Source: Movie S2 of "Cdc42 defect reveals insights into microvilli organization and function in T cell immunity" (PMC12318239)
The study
The authors delete or inhibit Cdc42, a small Rho family GTPase that regulates actin, in mouse thymocytes and T cells, and examine surface microvilli and T cell behaviour in culture and in living mice.

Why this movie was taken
It is part of the in vivo tests, comparing two kinds of cells in the same vessel. CD4+ single-positive thymocytes from Cdc42f/f OT-II mice (WT; CMRA dye, shown red) and Cdc42f/f CD4-Cre OT-II mice (Cdc42 KO; CMFDA dye, shown green) were injected intravenously into wild-type recipients that had earlier received dendritic cells loaded with OVA323-339 peptide. The dyes mark whole cells and do not report activity. Blue is Dextran-Cascade Blue, injected intravenously to show vessels. Single panel: two-photon imaging of the popliteal lymph node. An arrow labels the high endothelial venule (HEV); the dashed lines presumably mark its borders. Imaging lasted about 3 h; the printed clock runs from 0 to 9902 s in the usable frames. Scale bar 20 µm.

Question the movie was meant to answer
How do WT and Cdc42 KO cells each behave at and around the HEV over time, and do they differ?

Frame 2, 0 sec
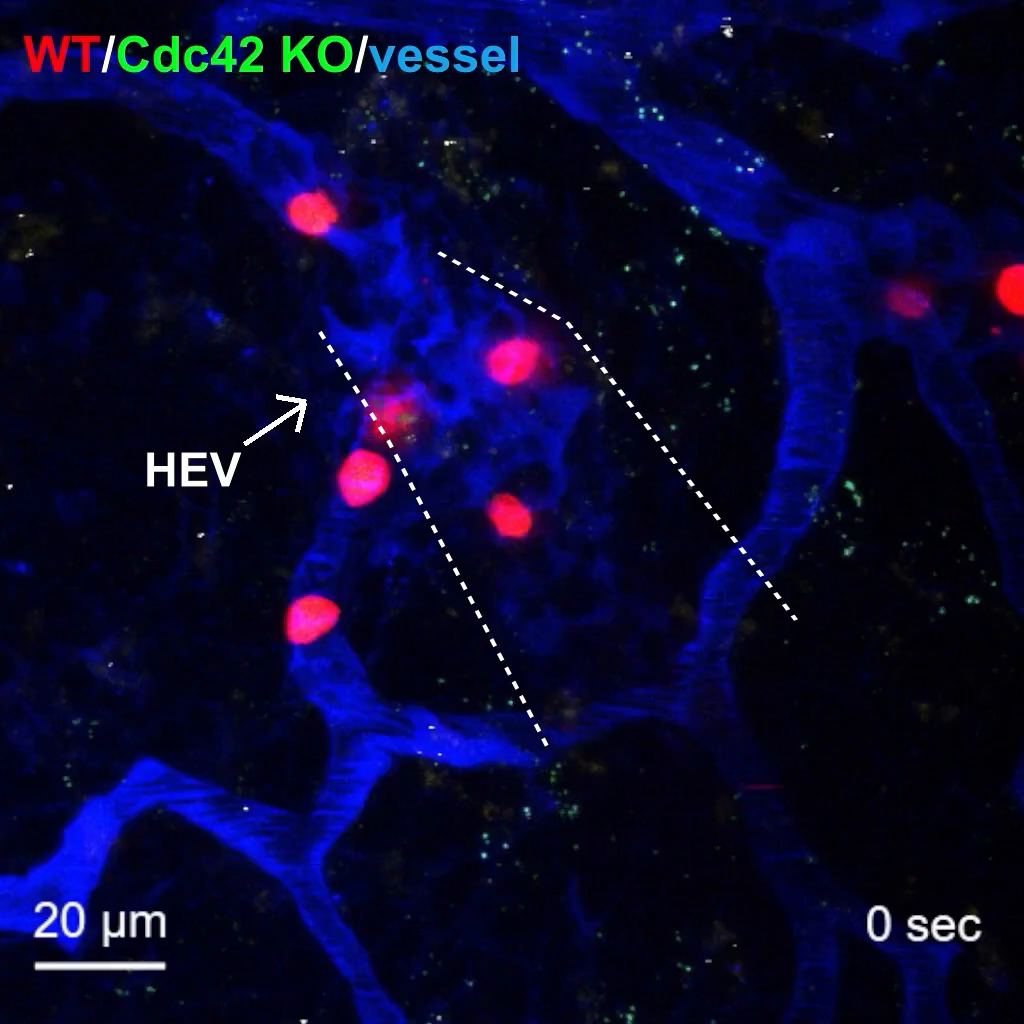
A high endothelial venule (HEV) is the main gate from blood into a lymph node. In earlier work, lymphocytes tether and roll there through L-selectin, often carried on microvillus tips. CCR7 signalling then activates integrins, the cells arrest, and they crawl and squeeze between the plump endothelial cells into the parenchyma. Here the parenchyma should hold OVA-loaded dendritic cells, unlabelled, which OT-II cells can recognise. Because both genotypes share one vessel, the movie can test whether losing Cdc42, and with it normal actin control, alters capture, arrest, crawling or exit.

The circulation is perfused: dextran fills the smooth capillaries, and the fine stripes in it are probably dye-excluding red cells moving during the scan. In the HEV the dextran is patchy and full of dark gaps, as expected where tall endothelium and unlabelled host lymphocytes crowd the lumen. About eight WT cells are present, compact and roughly 7 µm across. Two lie between the HEV borders, a dimmer one straddles the left border, and others sit on adjoining vessels. No whole Cdc42 KO cell is evident; the scattered specks are too small to be cells. One frame cannot tell arrested from moving cells, or luminal from extravasated ones.

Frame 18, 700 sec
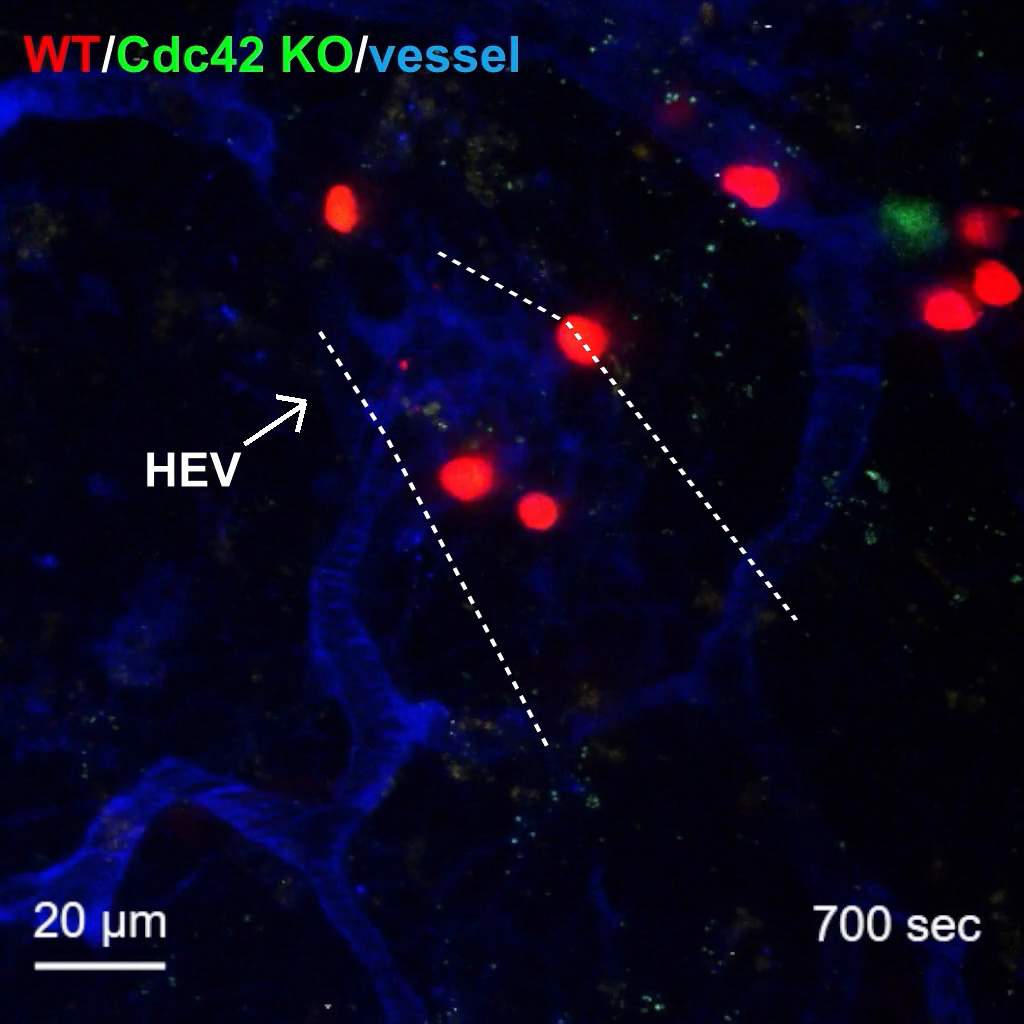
WT cells are settling into firm adhesion in the HEV. During the first 200 to 300 s, one WT cell moves several micrometres to the upper-right HEV border while another comes to rest near the lower-left wall. Both briefly look two-lobed and then round up. That would fit squeezing through a narrow gap, but overlapping cells could look the same, and the dashed line alone does not prove exit. After that, these two and their smaller neighbour shift little more than the drifting tissue, so they are effectively arrested, probably through chemokine-activated integrins. The two WT cells on the left-hand capillary are gone by 100 s, carried off by flow or, for one, possibly having crawled into the HEV.

Cdc42 KO cells do reach this vascular bed. At 100 s two appear as thin streaks, as expected of cells crossing the scan in flow; a WT streak at 200 s shows WT cells pass too. A KO cell is at the right-hand vessel junction at 200 s but not at 300 s, and a dim one is there at 700 s. None has yet lodged in the HEV, but so few cells cannot establish a capture defect.

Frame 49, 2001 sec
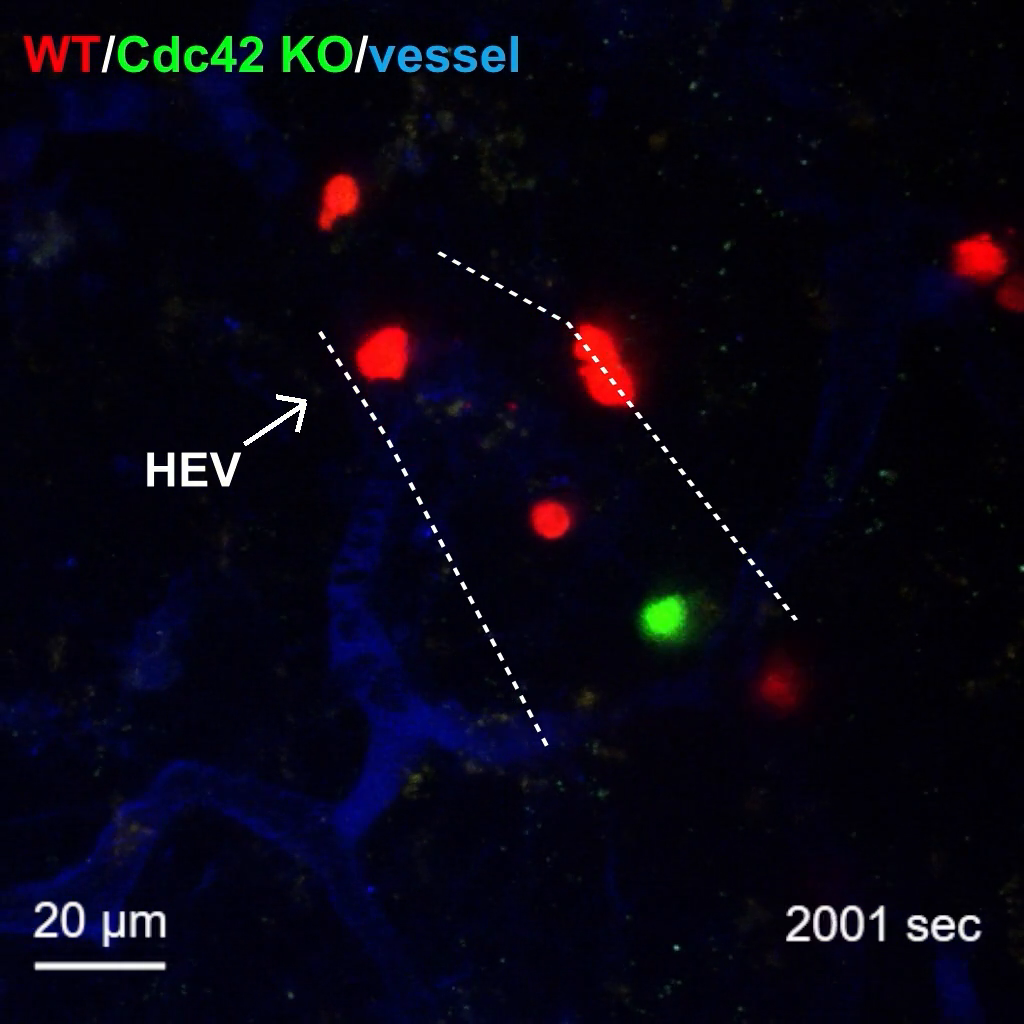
WT cells now differ in behaviour inside the HEV, and one has gone from arrest to crawling. The WT cell near the lower-left wall becomes irregular in outline and creeps about 20 µm along that border, roughly 1 µm/min, most of it after 1100 s. This slow, shape-changing movement suggests actin-driven migration on integrin adhesions rather than flow. Its smaller neighbour stays round and nearly still. At 1601 s three more WT cells lie in the lumen region. By 1701 s one has joined the WT cell at the right border, where the pair becomes lobed, and the other two are no longer seen, so only some contacts turn into retention. None of this proves exit, and the fading dextran makes the lumen harder to place.

Cdc42 KO cells now reach the HEV too. One sits at the left border at 1601 s, where a capillary meets the HEV, and is gone by 1701 s. Another is present in the lower HEV from 1701 s, dim at first and brighter in the same place by 2001 s, probably because it comes into focus. Losing Cdc42 therefore does not abolish retention here. Other KO cells pause in the right-hand branches but are gone by 1801 s.

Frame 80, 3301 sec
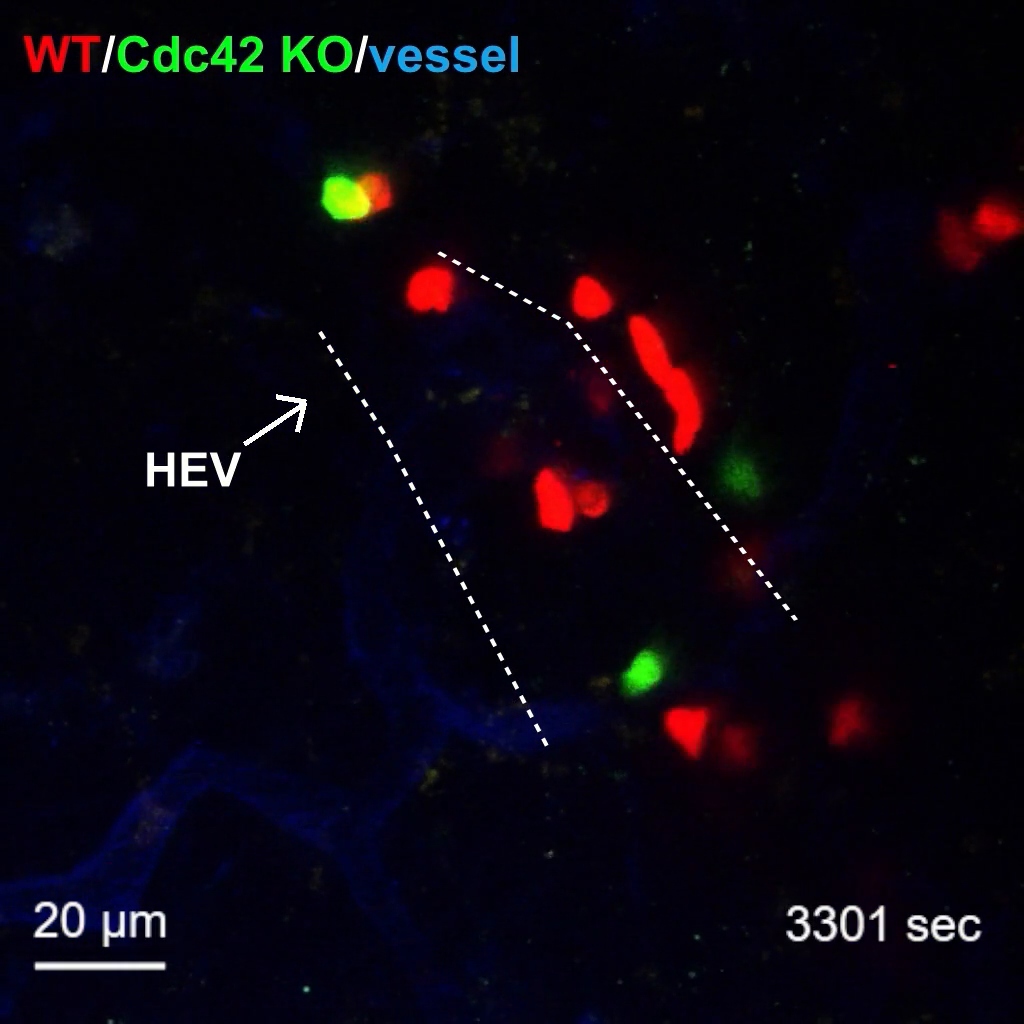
Cells of both genotypes crawl to the right edge of the HEV and onto its outer side. The paired WT cells there stretch along the outer side of the dashed line into a narrow file about 20 µm long. Another WT cell, first seen in the lumen region at 2401 s, crawls about 22 µm to the border bend by 2801 s (3 µm/min) and lies just beyond it by 3001 s. The retained Cdc42 KO cell extends a protrusion at 2201 s, elongates, and crawls about 25 µm (roughly 1 µm/min), reaching the border by 2801 s. By 3301 s it lies some 7 µm outside, dimmer, probably moving out of focus. Cdc42 loss therefore spares some polarization and crawling, perhaps through Rac or other actin regulators.

These displacements exceed the tissue drift of 2 to 3 µm, but depth is unseen, so crossing the line may mean exit or crawling around the wall. In other lymph nodes, T cells that cross HEV endothelium first crawl in a perivascular channel beneath the surrounding stromal sheath [PMC9715433]; these cells could be there.

Within the HEV, one angular WT cell crawls up to the still-round one, while a second KO cell, dimly present from 2501 s, barely moves. A third KO cell shows in the lumen region only at 2901 s, a brief stop or a change of depth. Another arrives upstream at 2901 s and crawls about 12 µm toward the HEV. WT cells upstream at 2201 s and a KO streak at 2801 s show delivery continues.

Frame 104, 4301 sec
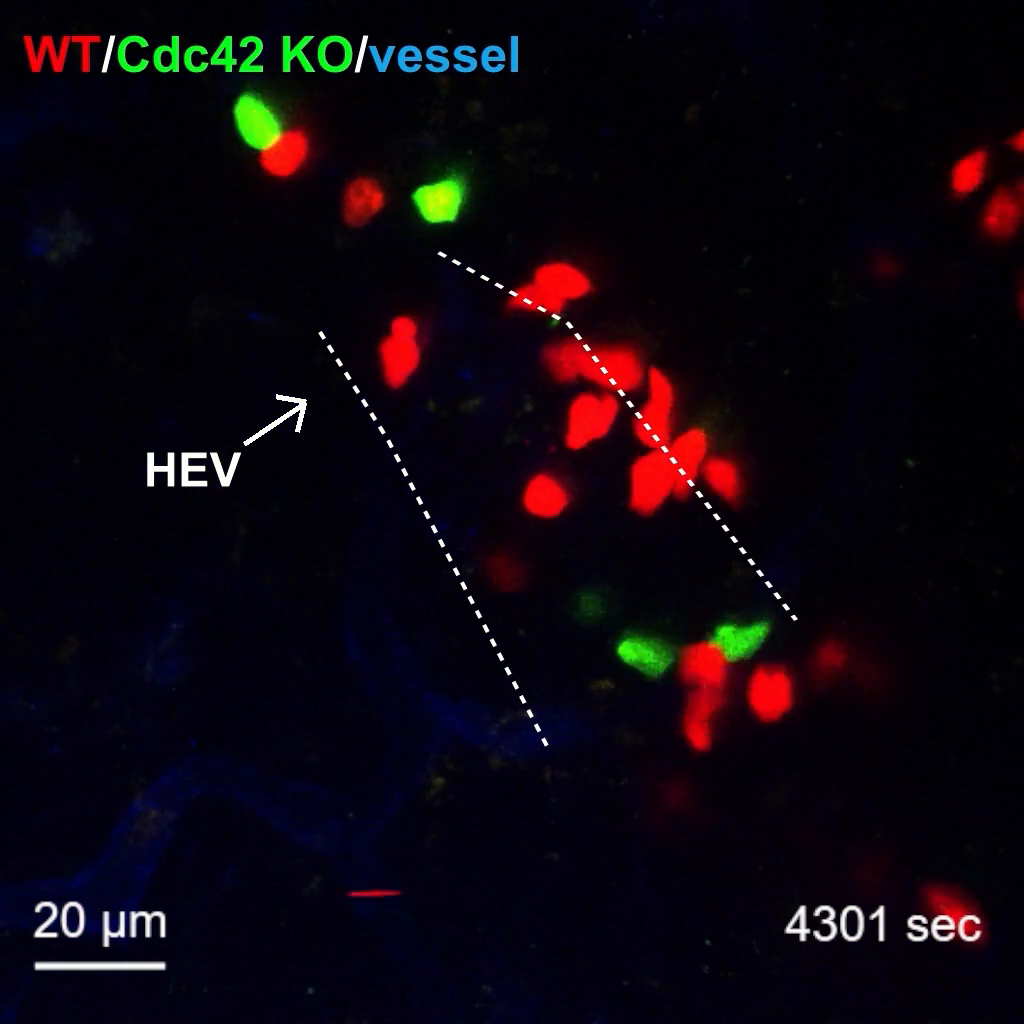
WT cells are accumulating along the right wall of the HEV faster than they clear. About three bright WT cells lay there at 3301 s; by 4301 s seven or eight crowd both sides of the border, some possibly brought up from other depths. One WT cell crawls about 10 µm into the upper HEV, and the central pair separates. Such crowding could reflect a preferred exit site, as other intravital work found for T cells at HEVs [PMC9715433], or waiting for space beneath the endothelium.

By 3601 s the lower WT cell of the file and the KO cell outside the border have both moved back close to the line, which favours crawling along or around the wall over completed exit.

KO cells remain motile but uneven. One crawls about 12 µm toward the HEV's upper end, then stalls; another, new at 3901 s, elongates and moves about 9 µm. The lower one deforms without advancing, so shape change is uncoupled from net movement there. A round KO cell appears beside the WT cells in mid-HEV at 4101 s and is gone by 4201 s, as expected of a brief arrest that fails, though a change of depth is possible.

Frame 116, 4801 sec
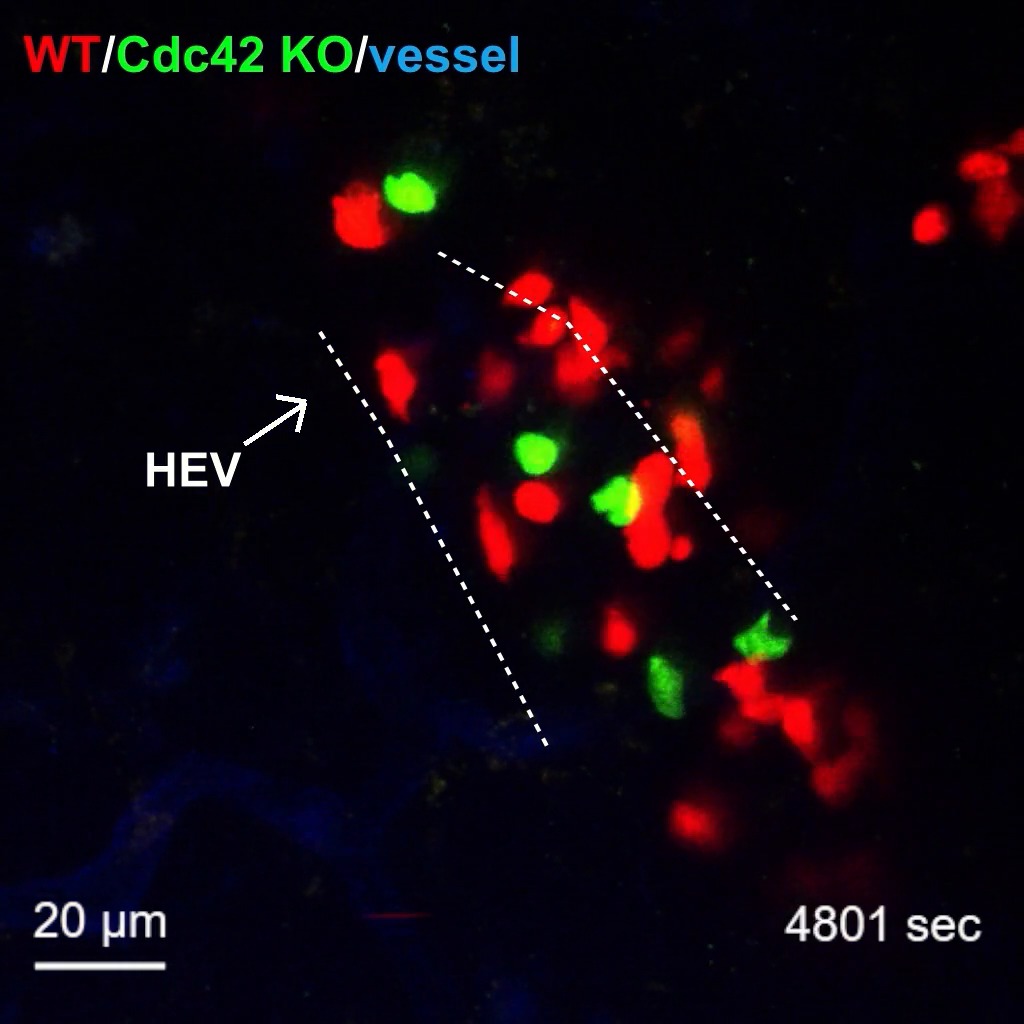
WT cells are still crawling along the crowded right wall, and Cdc42 KO cells now join them there. The central WT cluster merges around 4401 to 4501 s, puts out ragged lobes, then stretches along the vessel, as expected of actin-driven motility within a dense group. One WT cell appears beside the round WT cell at 4401 s and crawls about 12 µm toward the left wall, becoming spindle-shaped, while the round cell stays put. Not all WT movement is therefore toward the right-hand border.

A KO cell appears mid-HEV by 4601 s, shifts about 4 µm against the WT cluster and turns lobed; the mixed signal there probably means overlap in depth. Another KO cell is present by 4801 s. The lower KO pair keeps changing shape but gains only about 4 to 6 µm, suggesting that protrusion yields little displacement.

Dim WT cells outside the border could be exiting or merely out of focus. Streaks at 4501 and 4601 s show both genotypes still arriving.

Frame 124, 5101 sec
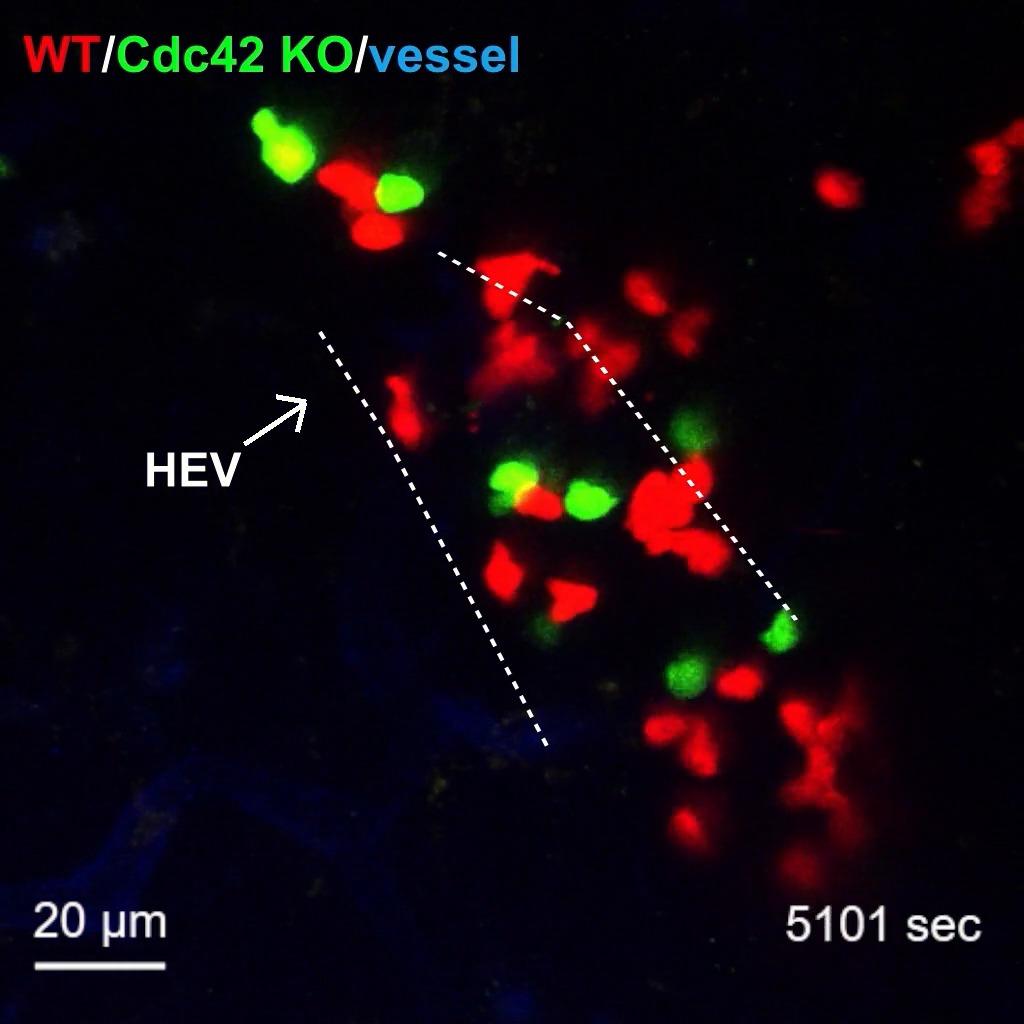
Cells of both genotypes are still feeding into the HEV from its upper end. A WT cell appears there by 4901 s and crawls about 10 µm down to the WT–KO pair, deforming as it goes; by 5101 s a KO signal with a small lobe (a protrusion, bleb or second cell) sits near where that WT cell entered.

WT cells change shape and position more. A lower one moves about 8 µm by 4901 s, then slows, suggesting stop-and-go crawling. At the upper bend, one draws out a thin process, either a leading protrusion or a tail still attached. Dim WT cells about 12 µm outside the right border brighten and shift along it, which fits migration beyond the wall, though another vessel is possible.

KO cells mostly shift 3 to 6 µm. The one on the WT cluster separates cleanly, supporting the overlap reading. A dim KO cell now shows just outside the border, perhaps previously masked by WT cells.

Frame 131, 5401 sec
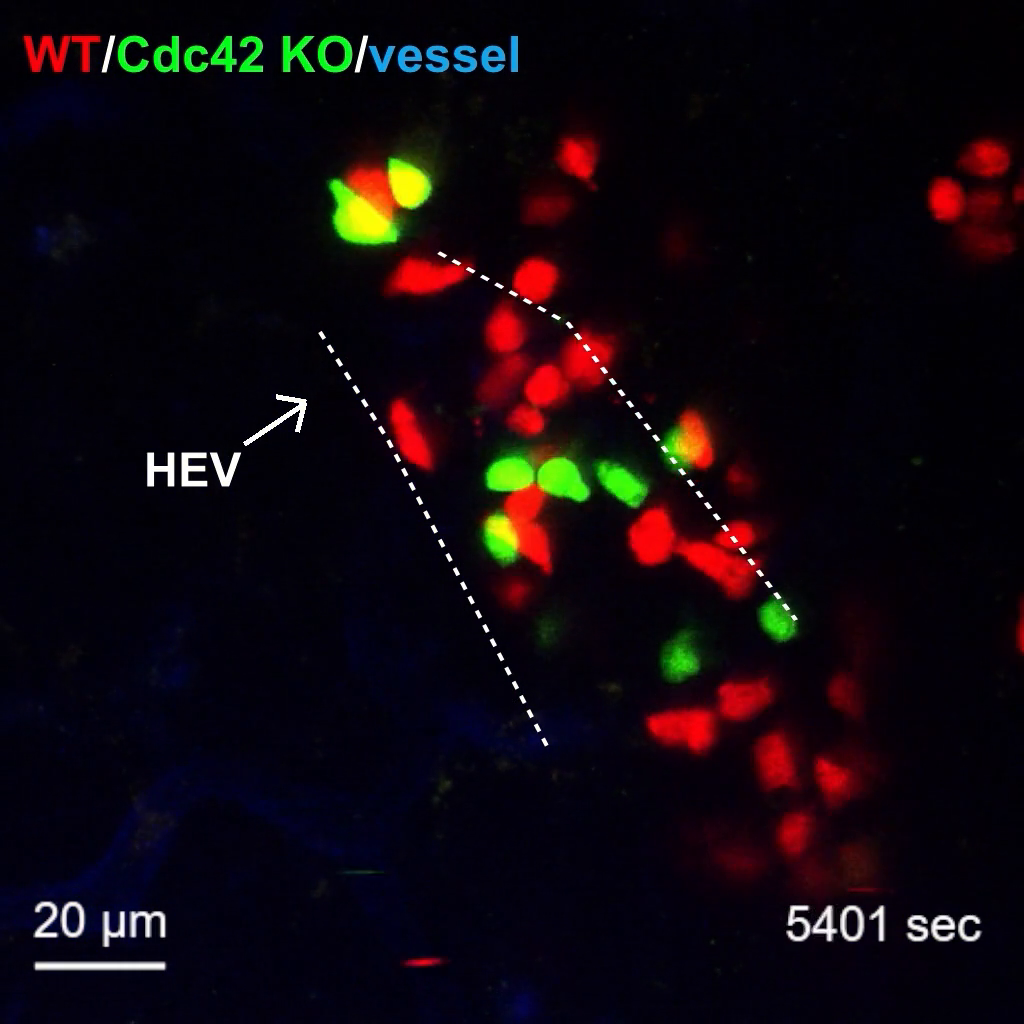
Cdc42 KO cells can clearly crawl in the vessel that feeds the HEV. The lobed KO cell upstream moves about 16 µm toward the HEV (roughly 3 µm/min), faster than earlier KO crawls, and stops short of the HEV mouth beside the other KO cell, overlapping a WT cell. Mid-HEV, two bright KO cells become four as one signal separates into two and a dim one brightens, probably through cells moving between depths rather than new capture. The two lower KO cells still barely advance, so KO motility varies widely.

The WT cell I described at the upper bend was probably two overlapping cells: the signal stretches, then separates, one cell crawling about 12 µm into the HEV mouth while the other stays.

Outside the right border, a WT cell with an irregular, branched outline travels about 23 µm (4 to 5 µm/min), and a dimmer neighbour heads the same way. This steady movement strengthens the case for migration beyond the wall, though another vessel remains possible. No KO cell matches it yet. Streaks of both genotypes show delivery continues.

